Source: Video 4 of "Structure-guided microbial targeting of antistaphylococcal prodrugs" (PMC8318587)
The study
The authors look for the Staphylococcus aureus esterases that activate carboxy ester prodrugs, and compare which ester groups are cut by those bacterial enzymes and by human and mouse serum.

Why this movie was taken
It is one of four movies in which live S. aureus, held in a microfluidic chamber at 37°C, is given one of four ester substrates (1O, 3C, 5O or 9C) chosen from a larger library. Here the substrate is 9C, as labelled in the frames. The substrates are pro-fluorescent: cutting the ester by an esterase releases a fluorescent product, seen in the green (GFP filter) channel. Cells also have a weak background fluorescence of their own, which was used to detect them. Buffer (PBS) flows first; at 10 min the flow is switched over about 2 min to PBS with 1% DMSO and 10 µM substrate. Single panel, 100× objective, fixed exposure of 500 ms, one image every 2 min. The printed clock runs from 0 to 36 min. Scale bar 5 µm.

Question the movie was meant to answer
Does the green fluorescence of the bacteria change after 9C is added, and if so how fast and how evenly between cells?

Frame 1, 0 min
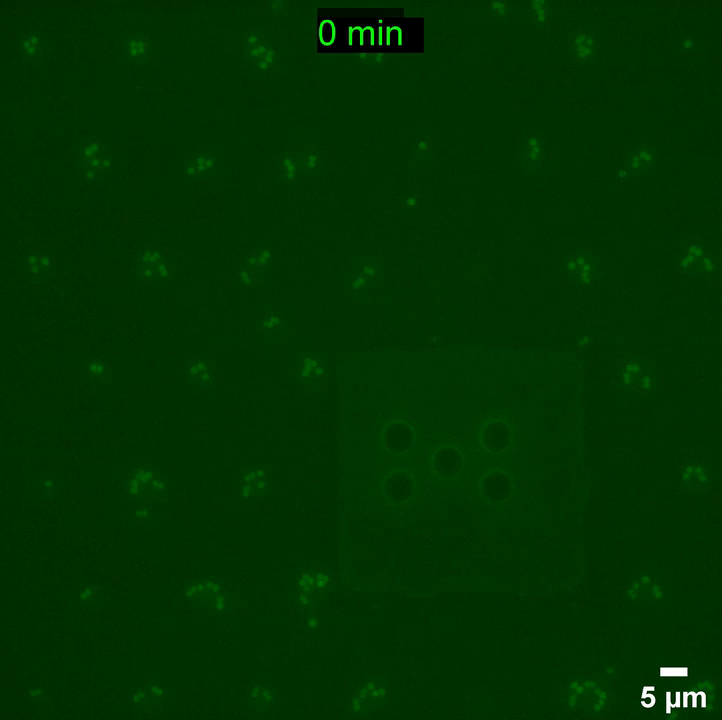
These *Staphylococcus aureus* cells are at rest in plain buffer, before any substrate arrives, so their faint glow is the cells' own fluorescence, probably largely from oxidised flavins, and not esterase product. Each coccus is roughly 1 µm across. Singles, touching pairs and groups of up to about ten cells sit in small arcs at regularly spaced sites, as expected for cells caught by the chamber's traps. Some touching pairs may be sister cells that have not separated, since staphylococci often stay attached after division. PBS supplies no carbon source, so little growth is expected.

The experiment will probe the cells' esterases. In the related study, bacterial enzymes of this kind unmask carboxy ester prodrugs: an uncharged ester can cross the wall and membrane, and hydrolysis then frees the active, charged drug inside. Substrate 9C replaces the drug with a masked fluorophore, so a rise in cell signal will report the combined result of uptake, cleavage and retention of the product, not enzyme activity alone.

At this baseline, the cells are uniformly dim and only slightly brighter than the surrounding buffer, with no strongly bright outliers. Any later difference between neighbours should therefore mostly reflect how each cell handles 9C.

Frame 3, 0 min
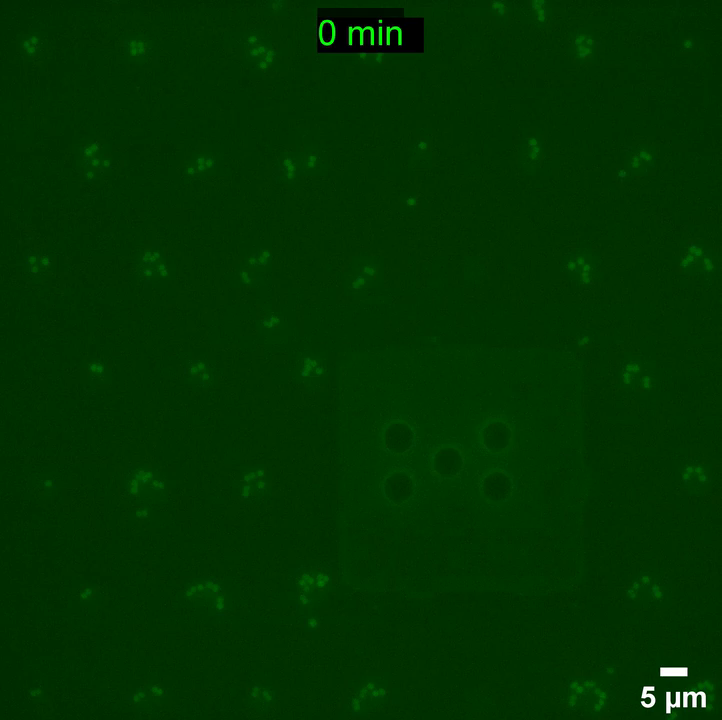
The cells remain in their resting, substrate-free state: the clock still reads 0 min, and every trapped group keeps the same members, positions and weak autofluorescence. This is effectively the same time point, so the match says nothing yet about how stable the cells' own glow is over minutes; the remaining buffer-only images before the switch at 10 min will have to show that.

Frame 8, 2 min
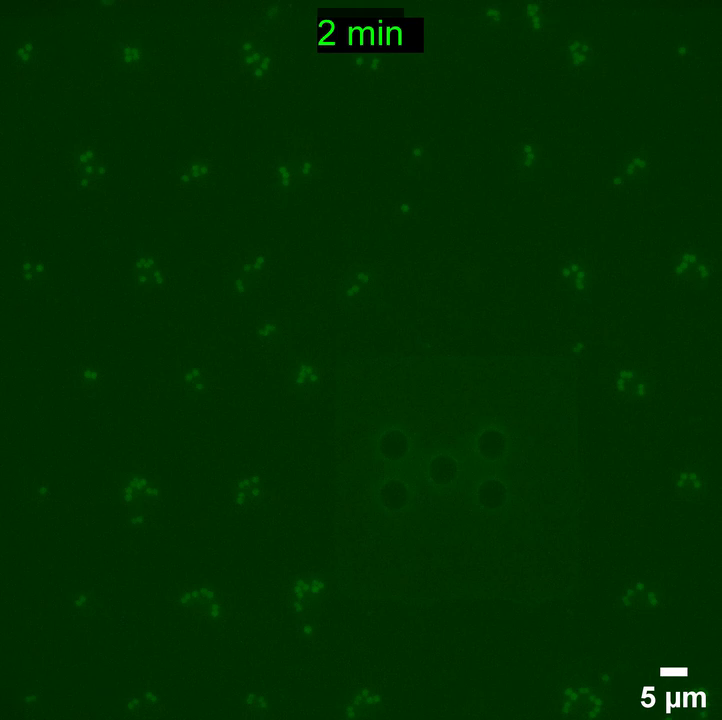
The cells stay in their resting state in plain buffer, and their own glow above the surroundings holds within about 2% over the first 2 min. No cell brightens, as expected before 9C has entered the chamber. The general background falls by about 6%, in cell-free areas too, so that part of the dimming is not a cell response. This first real test of the baseline suggests that the autofluorescent molecules inside, probably flavins, are neither changing redox state much nor bleaching strongly from a single exposure, although a small loss would be hard to separate from the falling background.

Every group keeps its members and spacing, so the cells are firmly held against the flow; the common shift of about 1.5 µm is stage drift, since fixed features of the chamber move with them. No new cells appear by division, but 2 min is too short to judge growth, because even in rich medium *S. aureus* typically needs 20 to 30 min to double.

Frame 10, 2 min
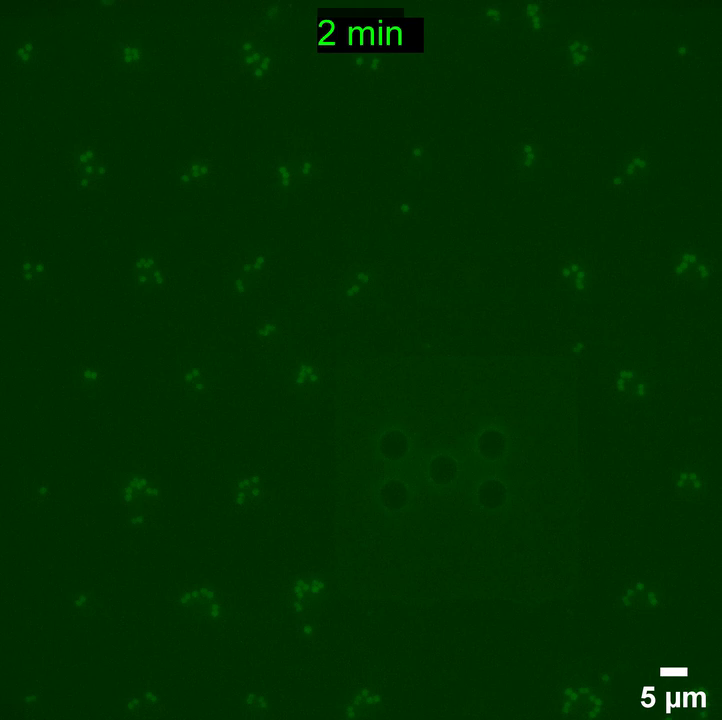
The cells are still in their resting, substrate-free state. The clock still reads 2 min, and every trapped coccus keeps the same position, neighbours and weak autofluorescence, so this is effectively the same image as before. It adds no new evidence on how steady the cells' own glow is, or on growth.

The cell-free square with five round marks is part of the chip and not open medium: in the companion 1O movie, where the fluid itself becomes fluorescent, the square stays dark and its five discs light up, so the square largely excludes fluid. The useful medium comparison is the open space between the trapped groups. If the cells cleave 9C and keep the product, they should brighten while that space stays dim. If it brightens too, and the square turns dark against it, some fluorophore is free in the medium, either leaked from cells or released by hydrolysis outside them.

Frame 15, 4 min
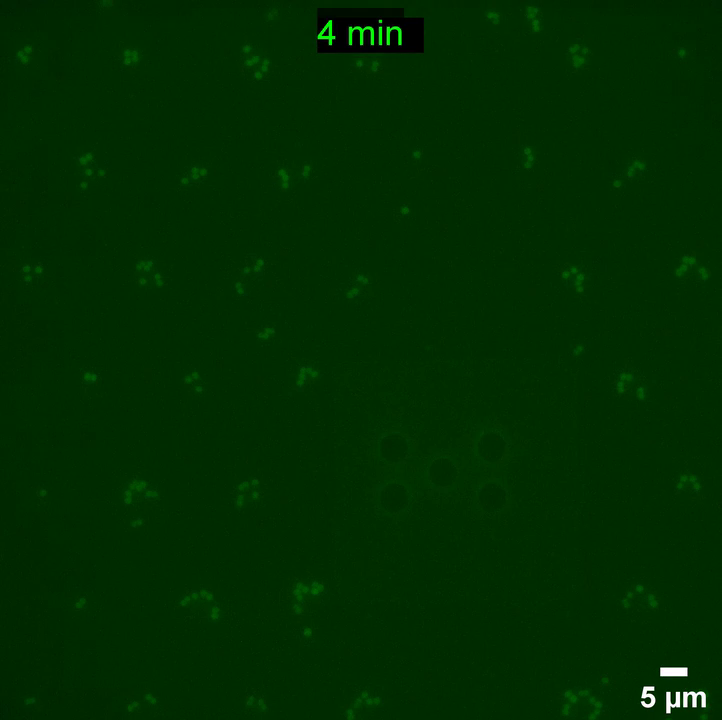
The cells are still resting in buffer without substrate, and their own glow above the surroundings dips by about 4% between 2 and 4 min. The open medium dims by a similar fraction, so no cell is reacting; slight bleaching, a lamp decline or a small focus change would each look like this. The endogenous fluorophores, probably flavins, are therefore only roughly steady under this exposure schedule. Neighbouring cocci remain similarly dim, so no cell yet stands out as intrinsically brighter.

The trapped groups keep their members, with no clear division or detachment. That fits starved cells in PBS, but 4 min is still too short to rule out growth.

The square block of the chip also glows less than before. Because it largely excludes fluid, its fading points to the chip material or the illumination more than to a change in the medium. The switch to 9C is still 6 min away.

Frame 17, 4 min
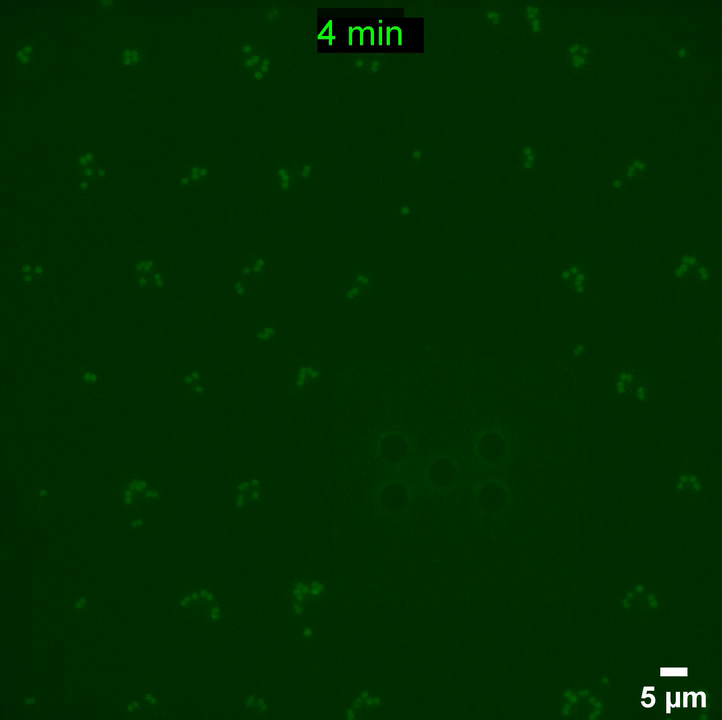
The cells are still resting in plain buffer with no 9C to cleave. The clock stays at 4 min, and each trapped coccus keeps its place, its neighbours and its weak autofluorescence. This is effectively the same exposure shown again, so it cannot count as another measurement of how stable the cells' own fluorophores are, and it says nothing new about growth or detachment. The only differences, faint shifts in the background texture around the cells, are compression noise and not fluorophore in the medium.

The baseline therefore still rests on three independent time points, 0, 2 and 4 min, all at a similar low level with a slight downward drift.

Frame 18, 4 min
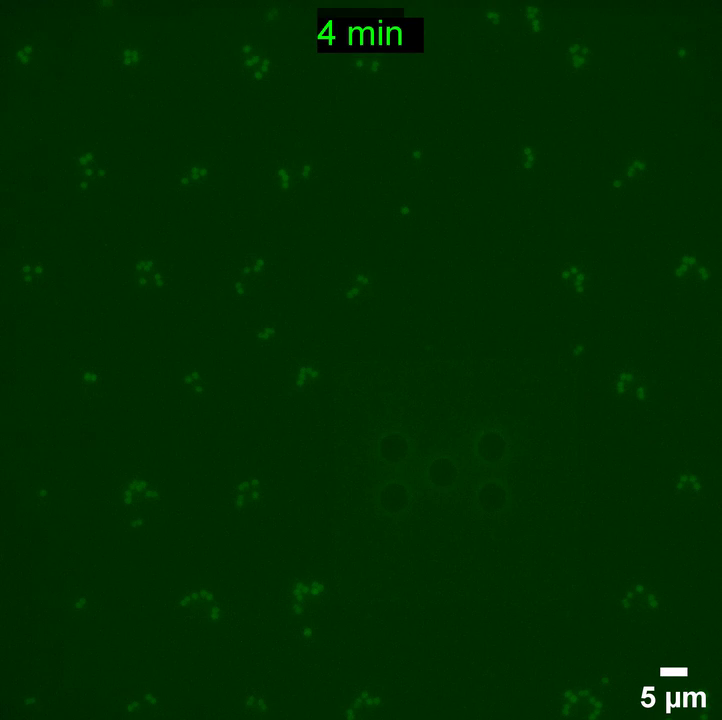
The cells are still at rest in substrate-free buffer, glowing only with their own weak autofluorescence. The clock again reads 4 min and every coccus keeps its place, its neighbours and its brightness, so this is the same time point shown once more and not a fourth baseline measurement. It adds no evidence about bleaching, redox shifts in the probable flavins, growth or detachment.

The open medium between the trapped groups also stays dim, as it should with no 9C in the chamber. The next independent test of the cells' own glow will be the 6 min image, still before the switch at 10 min.

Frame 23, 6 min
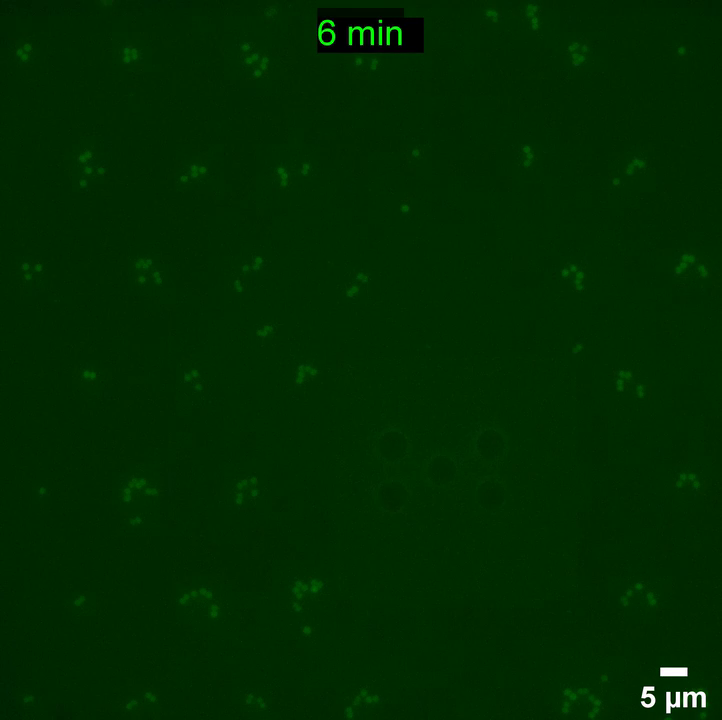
The cells remain at rest in plain buffer, and their own glow at 6 min is within about 2% of its 4 min level. This is the fourth independent baseline point. The probable flavins have drifted down by about 8% since the start, which would fit mild bleaching, but a falling lamp or a small focus change would look the same. A drift this slow and shared by most cells gives no sign of lysis, which would probably empty single cells abruptly, but it is not a test of viability.

Each coccus I can follow, including those in the touching pairs and trios, keeps its neighbours, with no clear division or detachment. Six minutes without a carbon source is still too short to judge growth. The slight common shift is stage drift, because fixed chamber features move too.

The open medium stays dim, with no sign of free fluorophore. Substrate is still 4 min away, so this says nothing yet about esterase activity.

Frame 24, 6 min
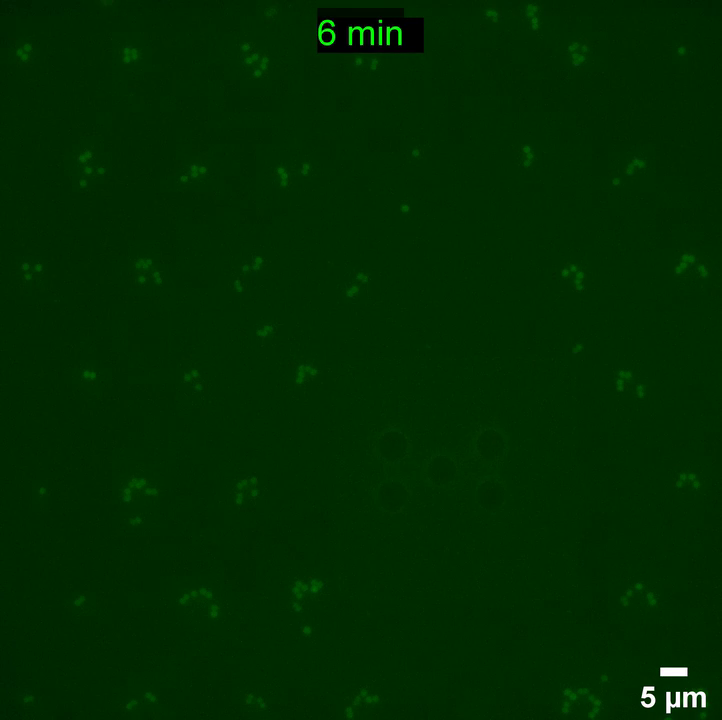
The cells are still at rest in plain buffer, showing only their own weak autofluorescence. The clock stays at 6 min and every coccus keeps its place, its neighbours and its brightness, so this is the same time point shown again and not a fifth baseline measurement. It adds no evidence about bleaching, redox shifts in the probable flavins, growth or detachment.

The few isolated single cocci, at least four of them, glow within the range of individual cells in the pairs and small clusters. At this coarse level, a cell's own glow does not depend obviously on having neighbours, which will help if grouped and lone cells later respond differently to 9C. The independent baseline remains 0, 2, 4 and 6 min, with the substrate switch still 4 min away.

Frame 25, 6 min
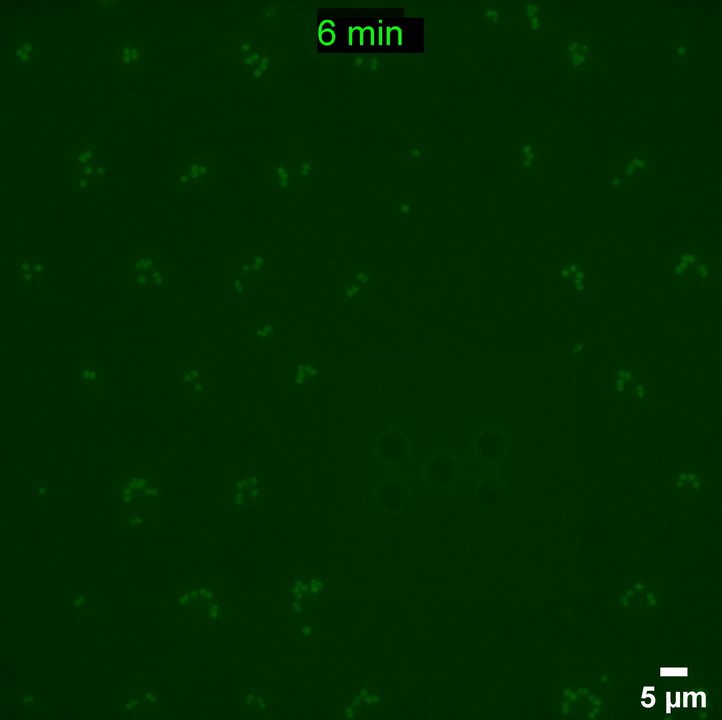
The cells are still at rest in substrate-free buffer, with only their own weak autofluorescence. The clock again reads 6 min and each coccus keeps its place, neighbours and brightness, so this is the same time point repeated. It adds no evidence about bleaching, redox shifts in the probable flavins, growth or detachment, and the independent baseline stays at 0, 2, 4 and 6 min.

Small brightness differences between the lone cells, as between grouped ones, could come from focus as easily as from physiology, so they should not be read as differences in metabolic state.

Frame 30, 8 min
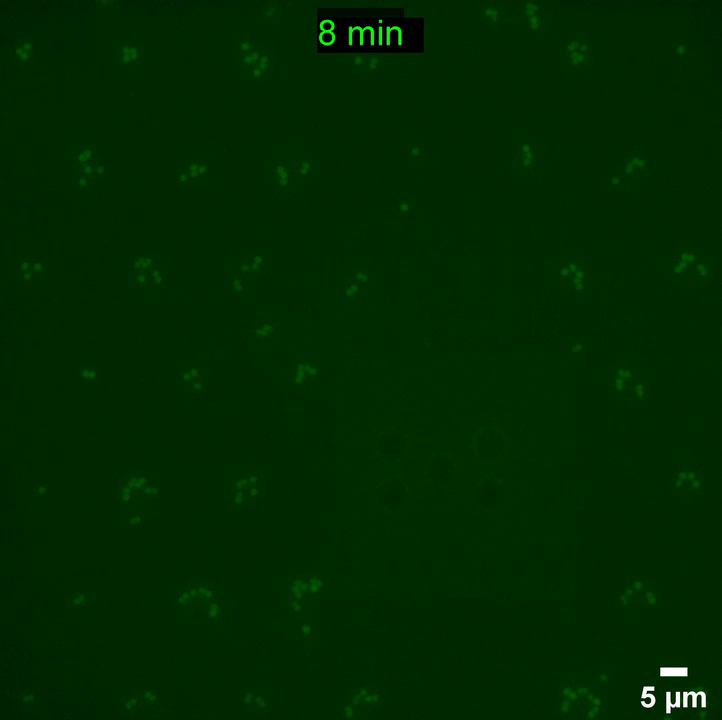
The cells remain at rest in plain buffer, and their own weak glow at 8 min is about the same as at 6 min. This is the fifth independent baseline point. Since the start it has slipped by about 9% in the typical cell, while the open medium has dimmed by about a sixth; mild bleaching, lamp decline or focus could each contribute. One of the two neighbouring lone cocci has lost more, about a quarter, which may be focus or a loss of fluorophore in that cell. No cell has brightened ahead of its neighbours, so a rise clearly above this level after the switch would be hard to blame on a baseline that drifts downward, whereas a very small one could be masked.

The trapped groups keep their members, including the loosely spaced cocci, with no clear division or loss. Eight minutes without a carbon source fits little or no growth, but does not prove it.

This is the last image clearly before the switch. At 10 min the flow only begins to change, over about 2 min, so that image may still show cells that have met little or no 9C.

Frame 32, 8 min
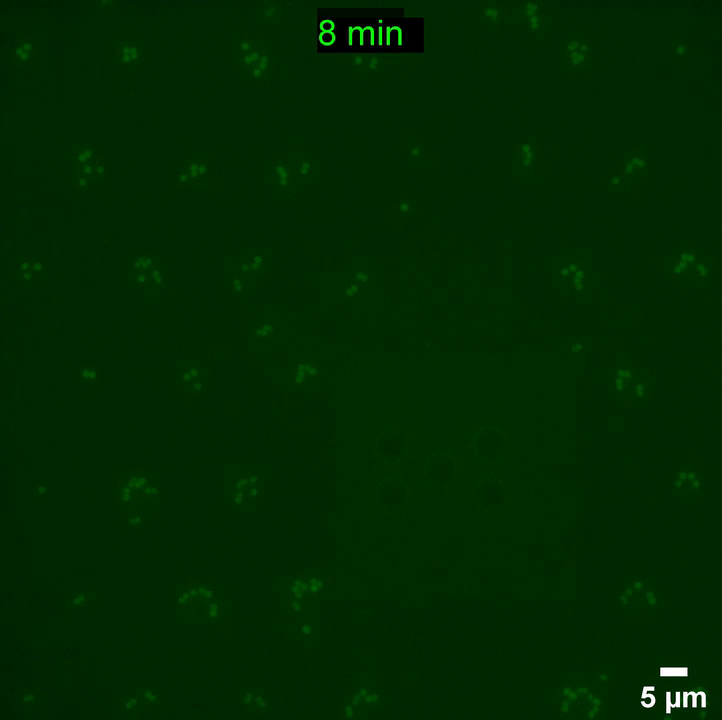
The cells are still at rest in plain buffer, showing only their own weak autofluorescence. The clock stays at 8 min and every coccus keeps its place, its neighbours and its brightness, so this is the same time point shown again and not a sixth baseline measurement. It adds no evidence about bleaching, redox shifts in the probable flavins, growth or detachment. The open medium is equally unchanged apart from compression texture.

The independent baseline therefore stands at 0, 2, 4, 6 and 8 min, with no esterase activity tested yet because the cells have not met 9C.

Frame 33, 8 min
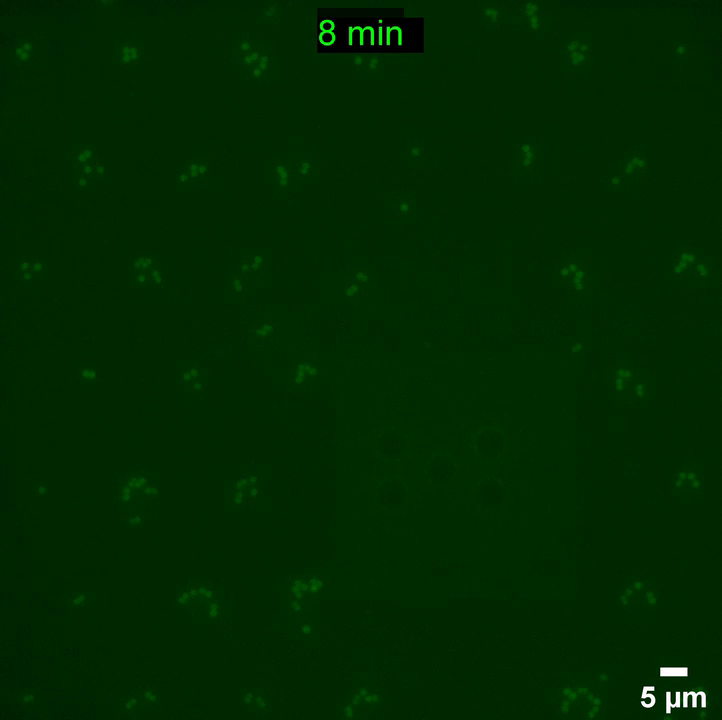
The cells are still at rest in substrate-free buffer, showing only their own weak autofluorescence. The clock again reads 8 min and every coccus keeps its place, its neighbours and its brightness, so this is the same time point repeated. It adds no evidence about bleaching, redox shifts in the probable flavins, growth or detachment. The medium between the trapped groups is also unchanged apart from compression texture.

The flow only starts to switch at 10 min, so cells in that image may still be showing nothing but autofluorescence. For now the independent baseline is 0, 2, 4, 6 and 8 min, and the cells' ability to take up and cleave 9C remains untested.

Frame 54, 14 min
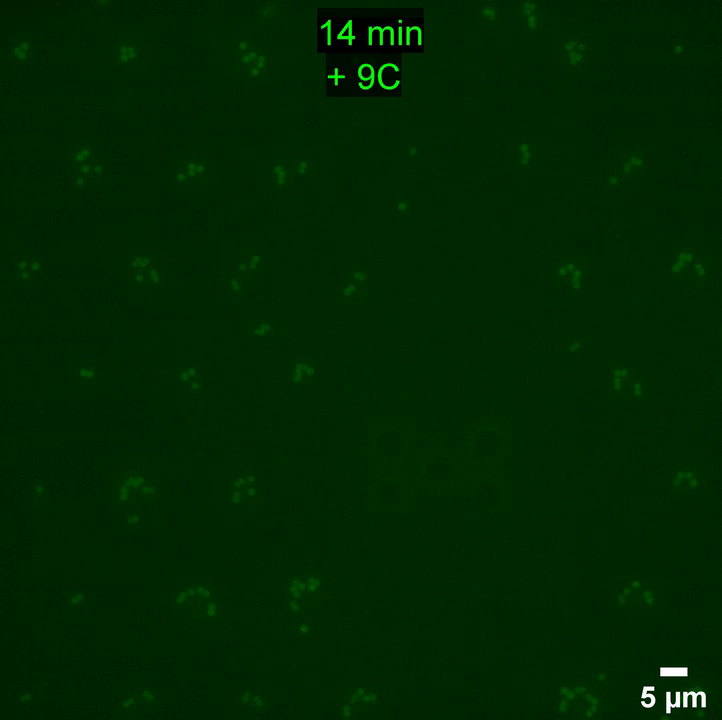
The cells have probably met 9C by now, but they show no burst of esterase product. At 14 min, 4 min after the switch began and about 2 min after it should have finished, their own glow is about 6% lower than at 8 min, and none stands out above its neighbours. The images at 10 and 12 min show no transient rise either. The upper of the two neighbouring lone cells is clearly fainter, but most of its loss came before the switch, so 9C did not start it; focus, bleaching or loss of its own fluorophores could.

Rapid uptake, cleavage and retention of product therefore looks unlikely. Slow entry or an acyl group that fits the esterases poorly could explain this, and product escaping into the flow is also possible. Because masked 9C is dark, these frames cannot confirm when it reached the cells. In the companion 1O and 5O movies, though, the signal has already jumped by 12 min under the same schedule, so a long delivery delay is unlikely.

The open medium stays dim, with no visible build-up of free fluorophore. Groups keep their members, so 1% DMSO has caused no obvious detachment.

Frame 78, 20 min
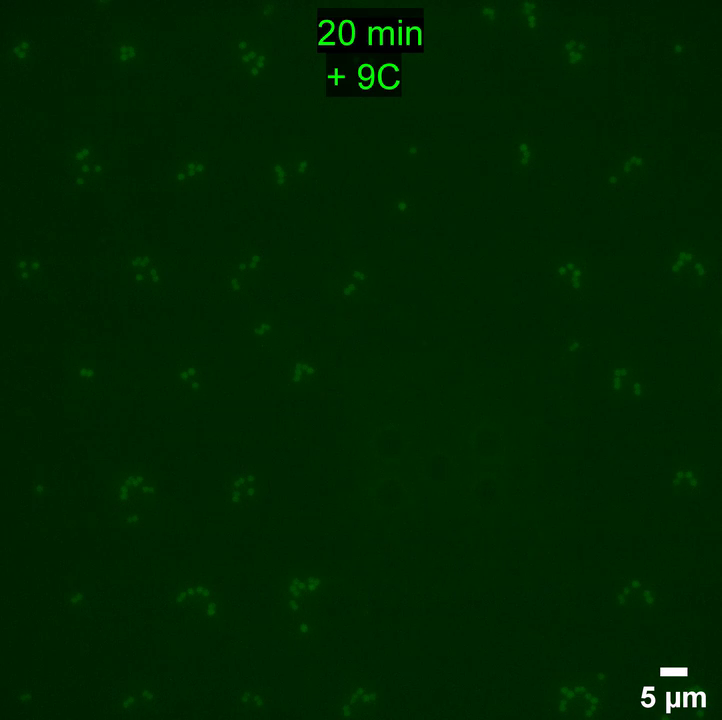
The cells still accumulate no visible product from 9C at 20 min, about 8 min after the buffer exchange should have finished. Their typical glow has recovered a few per cent since 14 min and sits at its pre-switch level, with no cell more than about a fifth above its own baseline, in groups and alone alike. A recovery this small is probably focus, so there is neither a clear population-wide rise nor a responsive minority.

In *S. aureus* the esterases FrmB (also called FphF) and GloB remove the ester groups of a carboxy ester prodrug, and FrmB cuts esters branched next to the carbonyl poorly [PMC8957240]. Poor fit of the 9C acyl group to such enzymes is a plausible cause, but slow entry would look the same here. Product loss is less attractive, because cells in the companion 3C movie have brightened almost fourfold by this time and kept the product while their medium stayed dim. Conversion too small to exceed autofluorescence would also be missed.

Groups keep their members with no clear division or detachment. Twenty minutes approaches one doubling time in rich medium, so this now supports little growth in carbon-free buffer.

